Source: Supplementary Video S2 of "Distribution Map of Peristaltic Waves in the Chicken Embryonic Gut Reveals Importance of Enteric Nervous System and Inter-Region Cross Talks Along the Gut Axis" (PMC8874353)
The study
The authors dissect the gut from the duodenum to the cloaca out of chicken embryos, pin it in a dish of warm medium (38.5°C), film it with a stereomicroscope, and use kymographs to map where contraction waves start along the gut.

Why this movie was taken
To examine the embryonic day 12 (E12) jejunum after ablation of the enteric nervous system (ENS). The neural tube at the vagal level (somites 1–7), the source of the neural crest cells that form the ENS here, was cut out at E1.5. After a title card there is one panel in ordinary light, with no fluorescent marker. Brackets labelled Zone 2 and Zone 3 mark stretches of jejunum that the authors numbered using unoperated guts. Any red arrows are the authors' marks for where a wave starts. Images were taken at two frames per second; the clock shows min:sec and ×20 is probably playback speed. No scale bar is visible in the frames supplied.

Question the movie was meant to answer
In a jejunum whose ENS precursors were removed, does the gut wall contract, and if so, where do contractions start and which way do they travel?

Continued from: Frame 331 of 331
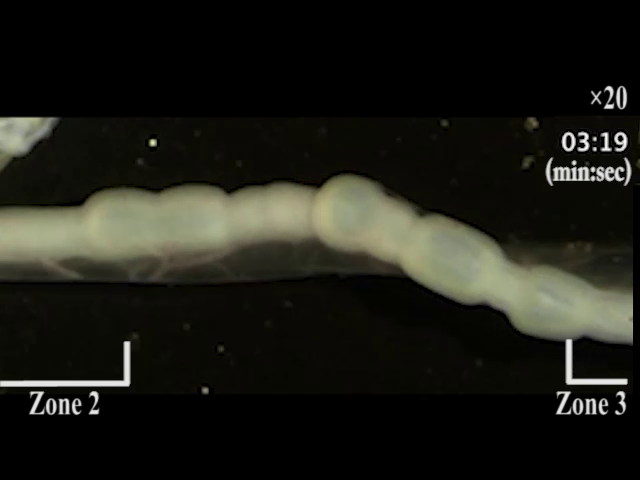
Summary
The jejunum behaves as an excitable tube: circular muscle fires locally, excitation probably spreads through coupled neighbours, and the narrowing pushes fluid into relaxed wall. Waves start at two sites by 00:07–00:11, and their facing fronts empty the swelling between them by about 00:26. Another begins near Zone 3 at about 00:38. Three marked sites fire between 00:59 and 01:07, and two more beside Zone 2 by 01:30. An unmarked site inside Zone 2 also fires, clearly at 01:08, 02:21 and 03:12 and probably near 01:28. Most clearly resolved origins send narrowing both ways. Where opposing fronts meet, the trapped pocket rounds up and then empties, often back through muscle that has just relaxed, as at 01:34–01:38, 02:21–02:29 and 02:55–02:59. Fronts probably stop because each meets the other's refractory muscle; such mutual annihilation is also described in unoperated chick gut (PMC5319669). Relaxed wall then fires again, including the site near Zone 3 at about 00:38, 01:07, 02:01, 02:36 and 03:11. The result is mostly back-and-forth movement of fluid, with no steady transport in one direction.

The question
The movie answers it partly. It clearly shows that the wall contracts after ENS-precursor removal, that waves start at several sites between the brackets and at one inside Zone 2, and that they travel both ways (frames 32–63, 126–153, 206–233 and 241–331). Sites near Zone 3, beside Zone 2 and inside Zone 2 are reused, so origins are neither single nor wholly random. Fronts also seem to enter from beyond Zone 3, so origins may lie out of view. The authors' companion clip of an E12 jejunum without ablation shows one marked site firing about every 70 seconds and sending waves both ways, so reuse and two-way travel are not consequences of ENS loss. Whether ENS loss shifted the origins can't be judged from one gut: Zone 2 still fires here, and origins outside the numbered zones are reported to be frequent in unoperated guts too (PMC9465477). Nor does ordinary light confirm neuron loss, so surviving neurons or surgical effects remain possible.

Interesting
1. The site near Zone 3 fires five times, at intervals of about 30, 54, 35 and 35 seconds. This could be a mesodermal pacemaker patch, but the intervals vary, and a simulation of muscle with random firing and a refractory period also produces recurrent sites without pacemakers (PMC9465477). My confidence in a pacemaker is low. Longer calcium imaging, followed by staining for Kit or ANO1 and neuronal HuC/D at that site, would test it.

2. That site refires soon after neighbouring pockets drain into it (before 02:36 and 03:11). Stretch may trigger the next wave, linking collisions to new origins. Confidence is low, because notches are easiest to see in wide gut, and the site also fired in narrow gut at 00:38. Draining the lumen, or briefly inflating one segment, would separate stretch from an internal clock.

3. One ring persists from about 01:30 to 02:21, creeping toward Zone 3. Its average pace is close to that of the other fronts, so it probably lasts because no opposing front meets it sooner. Fronts do stall briefly, as at 00:30–00:39 behind a tense pocket, which suggests that trapped fluid or contracted gut ahead can hold them back. I am confident of the pace, but not of the cause of stalling. Imaging calcium and diameter together, with the lumen drained, would show whether excitation itself pauses or only the visible narrowing.

